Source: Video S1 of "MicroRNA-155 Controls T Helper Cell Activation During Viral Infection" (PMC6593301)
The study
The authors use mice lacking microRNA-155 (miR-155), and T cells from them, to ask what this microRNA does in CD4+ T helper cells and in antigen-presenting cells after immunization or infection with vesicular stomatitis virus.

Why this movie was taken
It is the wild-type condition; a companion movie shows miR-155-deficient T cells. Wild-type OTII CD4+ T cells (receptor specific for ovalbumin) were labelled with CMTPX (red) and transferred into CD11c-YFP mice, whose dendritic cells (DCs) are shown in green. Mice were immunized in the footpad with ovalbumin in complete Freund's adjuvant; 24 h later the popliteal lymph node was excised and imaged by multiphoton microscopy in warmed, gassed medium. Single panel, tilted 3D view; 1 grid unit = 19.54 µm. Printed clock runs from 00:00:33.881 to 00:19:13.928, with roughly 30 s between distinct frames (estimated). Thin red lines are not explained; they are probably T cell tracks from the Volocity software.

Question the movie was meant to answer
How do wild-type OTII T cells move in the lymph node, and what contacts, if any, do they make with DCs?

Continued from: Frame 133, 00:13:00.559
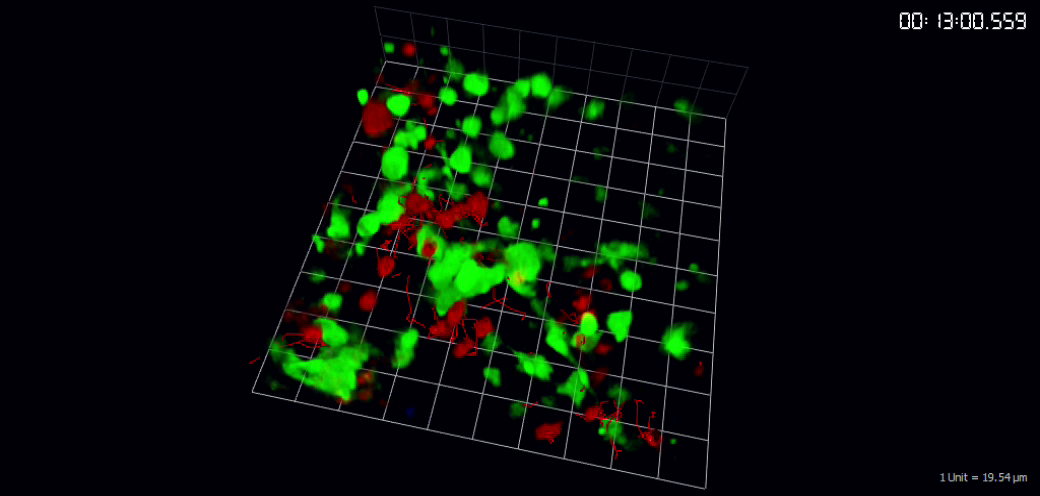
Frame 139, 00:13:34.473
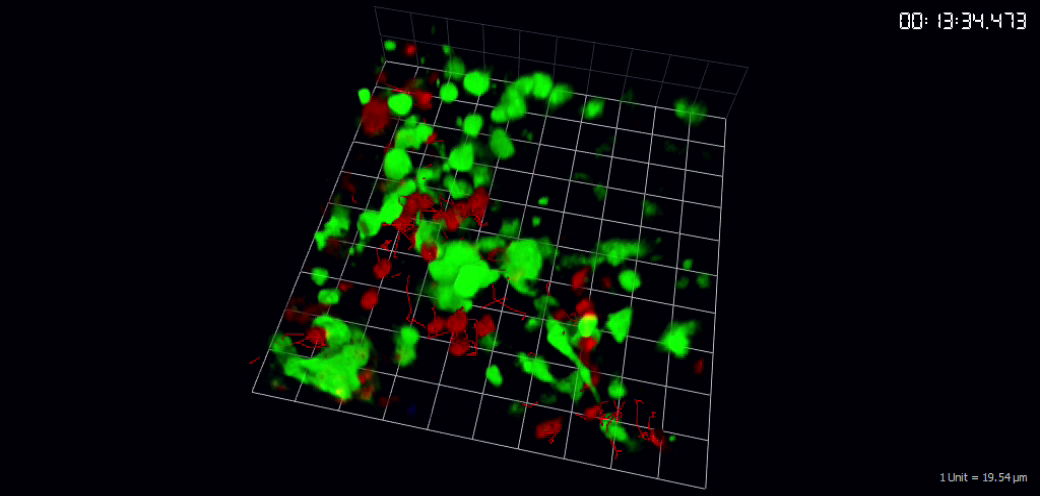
DCs change shape within half a minute while most OTII cells keep their places, so the DCs are renewing much of the contact surface. In the right-hand group, one DC thickens along the thin neck that has linked it to the DCs below since the start, so the two now form a process running roughly 25 µm. Shape change along an existing link explains the speed better than new growth. T cells line up beside it, below the DC that still carries the CMTPX–YFP overlap, and could be crawling along it or stretching between partners.

The T cell that left the rounded DC beside the branched DCs crawls on, about 7 µm toward this group.

Beneath the central cluster, the tapering DC end broadens into a rounded lobe as the T cell touching it recoils into a compact body just below. They remain close, consistent with tethering. The T cell in the left-hand notch also holds position while its DC frames it less fully. On the right-hand DC, the small overlap on the lower flank largely fades, so that apposition was probably brief or partly overlap in depth.

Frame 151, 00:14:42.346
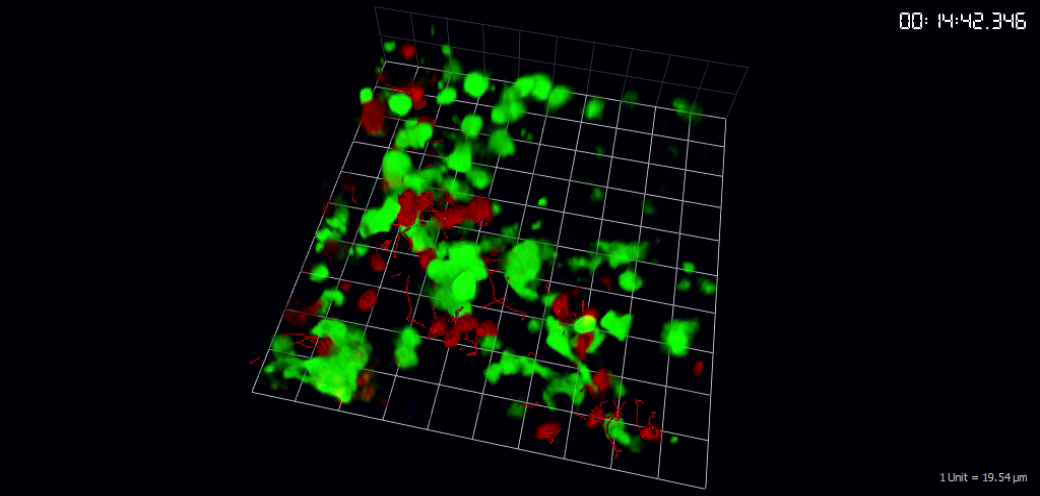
OTII cells can leave one DC neighbourhood and reach another within minutes. The T cell that left the rounded DC beside the branched DCs stretches diagonally, travels another 15–20 µm, then rounds up against the upper edge of the right-hand DC group. This suggests serial visits to DCs. A stop signal from TCR and integrin binding could produce the rounding, but whether it stays is not yet known. The T cells lined up along the DC process separate: one remains tucked below the DC carrying the overlap cap, while another appears to slide down and round up near the process's far end as that process shortens.

DCs also reconnect. Below the cluster, an isolated DC and its neighbour extend and join into a continuous strand, while a DC beside them curves into a crescent, possibly around an unlabelled cell.

The central cluster draws in its arm toward the right-hand DC, yet the T cells beneath it stay close to its lower end and pack together. Further up, T cells merge into a band as DCs close against its left end, consistent with shared local retention.

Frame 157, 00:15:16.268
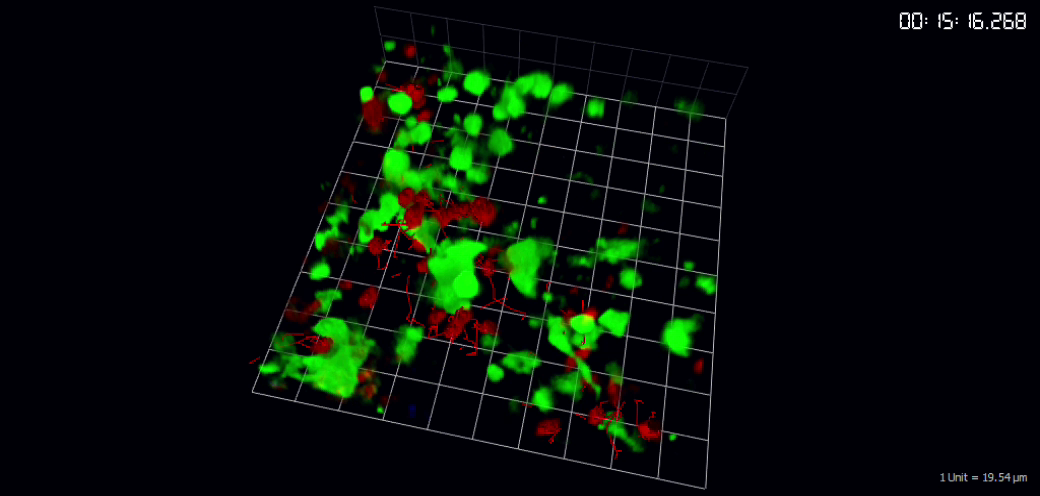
Some DC–T cell and DC–DC appositions change within half a minute, while local T cell groups persist. The OTII cell that had rounded up against the upper edge of the right-hand DC group shrinks to a small signal beside the overlap cap, about 4 µm away. That is consistent with slipping behind the DCs, so whether it has stopped there stays open. Below that cap, a T cell shifts roughly 4–5 µm down toward where the DC process narrows, probably crawling along it, and T cell signal also lies beside the process lower down.

The continuous DC strand below the cluster separates into a rounded DC and a broader one, and the crescent gives way to compact bodies. That connection was therefore brief contact or overlap.

The central cluster again sends a pointed arm toward the right-hand DC. A T cell becomes clear beneath it, and T cell signal overlaps the right-hand DC's near flank, suggesting both DCs border the same T cells. Beneath the cluster, T cells realign into a diagonal mass still meeting the DC's lower end, as tethered cells would; the upper band holds.

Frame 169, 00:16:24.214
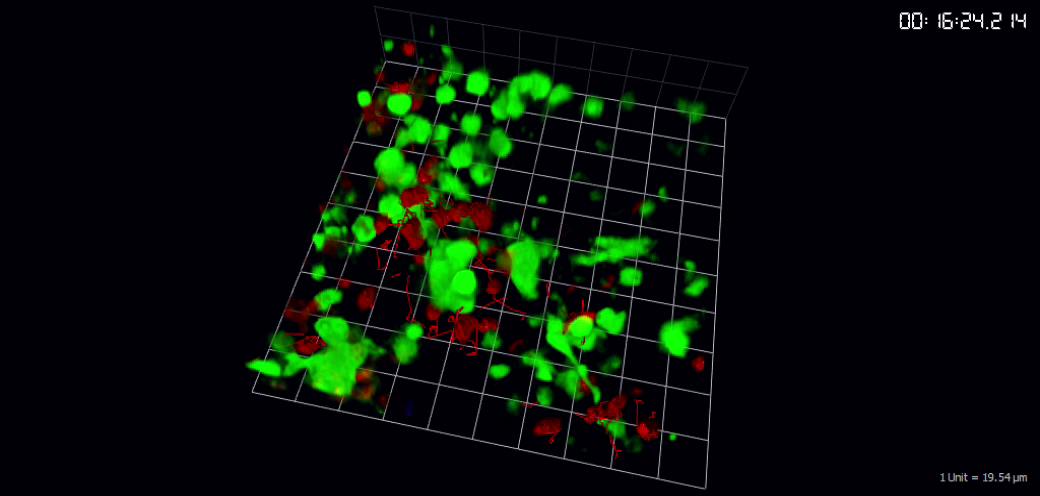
T cells gather over the lowest DC while others hold beside DC processes, so local crawling feeds DC-rich spots without emptying them. The T cell that had slid off the DC process near its far end crosses to the lowest DC and joins the cells there, which draw into a tighter mass. Beside the process itself, T cell signal present a minute ago stays almost in place, while the T cells higher up fade, through movement or DC cover. The process keeps about the same reach toward the lowest DC and shows as a continuous strand.

CMTPX signal again arcs over the upper edge of the DC carrying the overlap cap. This suggests that the T cell that reached that edge is still there, partly behind the DC.

The central cluster withdraws its pointed arm, yet T cell signal stays on the right-hand DC's flank and a T cell becomes distinct farther down the gap, so holding a T cell there does not need that bridge. Another T cell surfaces among the upper DCs and is still there at the end of the minute. At the cluster's upper left, a T cell stretches along a DC and then recoils, as a tethered cell would.

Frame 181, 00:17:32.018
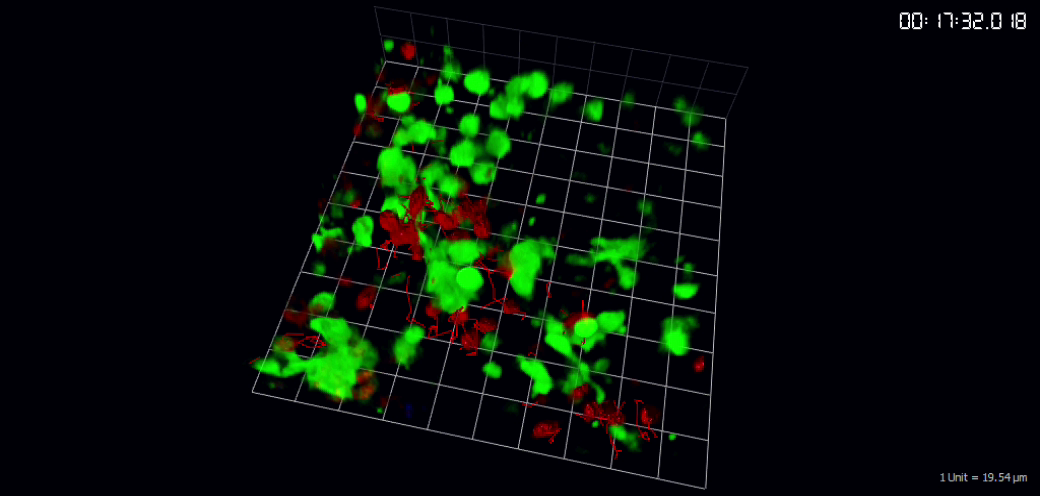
DCs now appear to reach into the OTII group at the cluster's upper left as its T cells draw together, so both partners probably build this contact zone. Two T cells there close into a broader mass, while a third lengthens upward. A thin DC process from the central cluster comes to run along the mass, and another DC stretches down beside the lengthening T cell. DC actin could drive these reaches, though part of the processes may have been hidden before.

The T cell in the gap by the right-hand DC was not retained: it crawls roughly 12–15 µm away from the cluster along one of the thin lines, supporting their reading as tracks. T cell signal nevertheless persists on that DC's flank and over the capped DC. Beneath the cluster, the T cell mass separates; one body stays against the DC tip while another sits just below.

The T cell beside the long DC process becomes clearer as it shifts about 4 µm off it toward the DC below, while the process thins at its neck but stays in place. Among the upper DCs, the T cell that had surfaced is now gone from its place, through movement or concealment.

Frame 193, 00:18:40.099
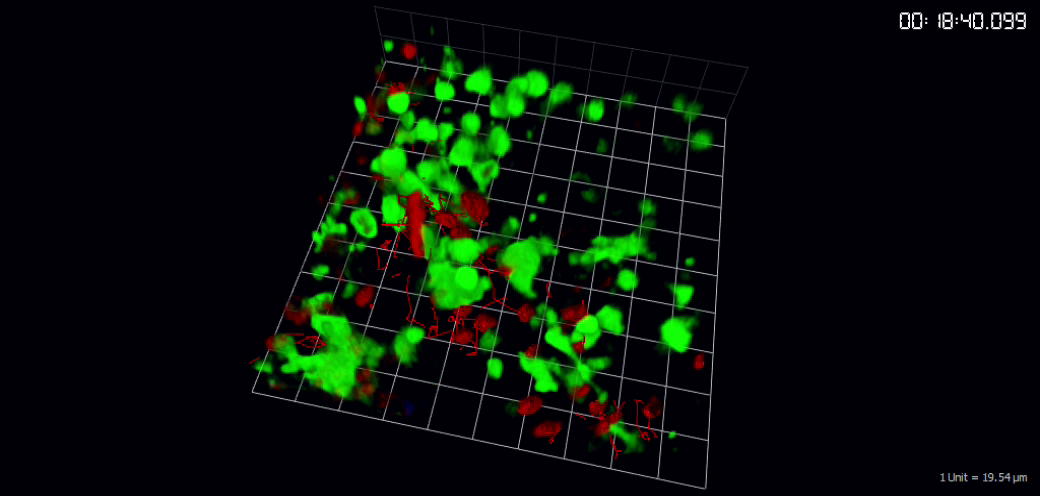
OTII cells at the central cluster's upper left align along the DC process that had reached them, as expected if adhesion and crawling spread their contact over that surface. The broad mass first narrows to two stacked bodies, with the DC's process tip bulging against the lower one, then becomes a smooth column roughly 35 µm long with CMTPX and YFP overlapping along its flank. That is too long for one ordinary T cell, so it probably holds at least two end to end; whether they touch the DC along the whole flank is unresolved.

The T cell leaving the cluster slows, covering about 7 µm in the first half-minute and almost nothing in the second, as it nears the right-hand DC group. A T cell emerges below the capped DC there, probably from behind it. On an elongated DC below the cluster, two T cells appear at opposite ends, so one DC may hold separate partners at once.

Beneath the cluster, the DC's tapered tip rounds up while its T cells stay close, again favouring local retention. On the right-hand DC's flank, T cell signal narrows to a small spot but is still present.

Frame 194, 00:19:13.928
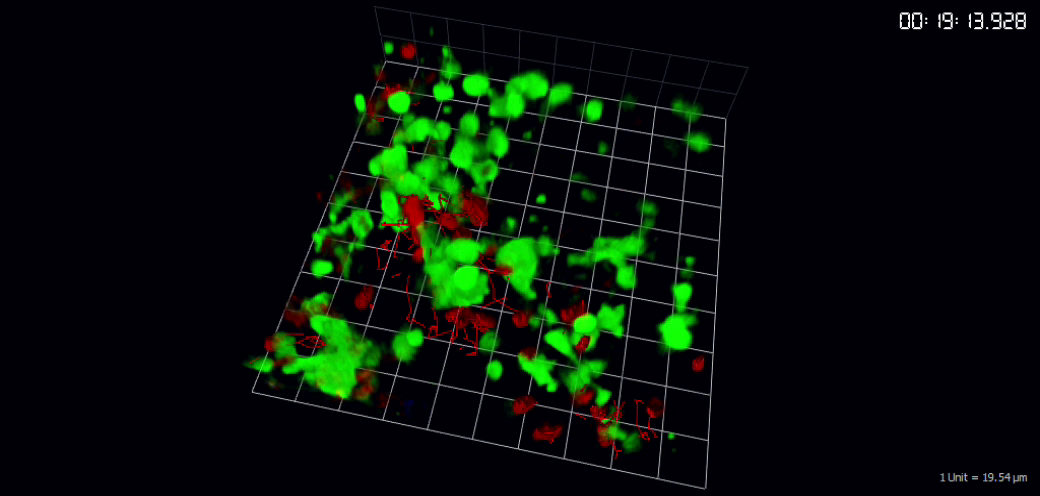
OTII cells stay gathered around the central DCs to the last frame, held by contacts that keep being reshaped. At the cluster's upper left, the smooth column becomes a broad T cell body tapering to a small rounded piece below, with the DC process lying over its lower flank. This strengthens the reading of at least two cells, probably with the DC sliding between or in front of them. Beneath the cluster, the separate T cells draw together into a band against the DC's lower edge as that edge broadens, consistent with both partners closing the gap.

T cell signal on the right-hand DC's flank lengthens again, so that apposition continues. The cell leaving the cluster shifts only about 4 µm without docking, and T cells remain at both ends of the elongated DC below the cluster.

Over 19 minutes, wild-type OTII cells mostly linger in DC neighbourhoods while a minority crawl, some stopping at a DC for minutes before moving on. That fits antigen-driven retention, but the movie reports no signalling and cannot exclude chemokines or crowding.

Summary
In a lymph node draining an immunized site, DCs display antigen peptide on MHC class II, and a matching T cell receptor can trigger adhesion that slows a crawling T cell. At 00:33, many wild-type OTII cells already lie against DCs. Over the next 19 minutes most stay within the same DC neighbourhoods, pivoting, stretching and recoiling. The group beneath the central DC cluster persists from 00:33 to 19:13, although its members cannot all be followed individually.

The DCs are also active. They extend and withdraw processes, and the central cluster repeatedly rearranges, yet T cells stay against its lower end from 09:36 to 15:16. A minority of T cells crawl near free-migration speed, and some show a full cycle. Beside the branched DCs, one crawls about 15 µm, stops at a rounded DC from 06:13 to about 11:52, and by 13:00 one of the two T cells there has left; it reaches the right-hand group by 14:42. From 14:42 to 19:13, T cells gather at the cluster's upper left, beside DC processes. Retention is therefore probably regional, built from contacts that are remodelled and sometimes released.

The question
The movie answers this partly. Wild-type OTII cells show mostly confined motion with a motile minority, and many lie close to DCs: beneath and at the upper left of the central cluster, in the right-hand group, in the lower-left aggregate and beside the branched DCs. Some appositions last many minutes: over eight for one T cell among the upper DCs (00:33 to just after 09:00), and more than five at the rounded DC. Others are shorter, such as about three minutes at the lower end of the right-hand DC (04:31–07:21). In other lymph node imaging, nearly all OT-II contacts with migratory DCs loaded with antigen lasted over 5 min, while polyclonal T cell contacts were shorter (PMC6682365).

The thin lines do not change during the movie. In the companion movie of miR-155-deficient cells, one T cell crawls about 50 µm along such a line, so the lines are very probably whole-recording tracks; here they are mostly short and kinked. Longer lines in the companion field hint at freer movement without miR-155, but one field each, with fewer T cells in the companion, does not establish it.

The movie does not establish true membrane contact, contact duration for each cell, or antigen dependence. One tilted view hides depth, cells become hard to follow in crowds, and signalling is not reported.

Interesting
1. T cells stop at a DC for minutes and then resume crawling (06:13–13:00 beside the branched DCs; release after 09:00 among the upper DCs), and one in the lower-left aggregate apparently backs off and returns to its DC (04:31–09:36). This could be serial sampling, or detachment as priming ends near 24 h. I am fairly sure of the behaviour, but not its cause. A calcium reporter, blocking MHC class II or LFA-1 during imaging, and non-specific T cells alongside would separate these.

2. OTII cells crowd together at the central cluster's upper left (14:42, 17:32–19:13). They could share antigen-bearing DCs or exchange cytokines through T–T contact. Crowding is clear, but direct T–T adhesion is uncertain. Two-colour OTII mixtures, co-transferred polyclonal T cells and higher-resolution imaging would test it.

3. One right-hand DC carries CMTPX–YFP overlap that peaks around 10:44 and is only a rim by 19:13. Layered apposition is likeliest; membrane transfer or uptake is possible, with low confidence. Single-plane sections, membrane-specific labels and flow cytometry of sorted DCs, excluding doublets, would distinguish these.

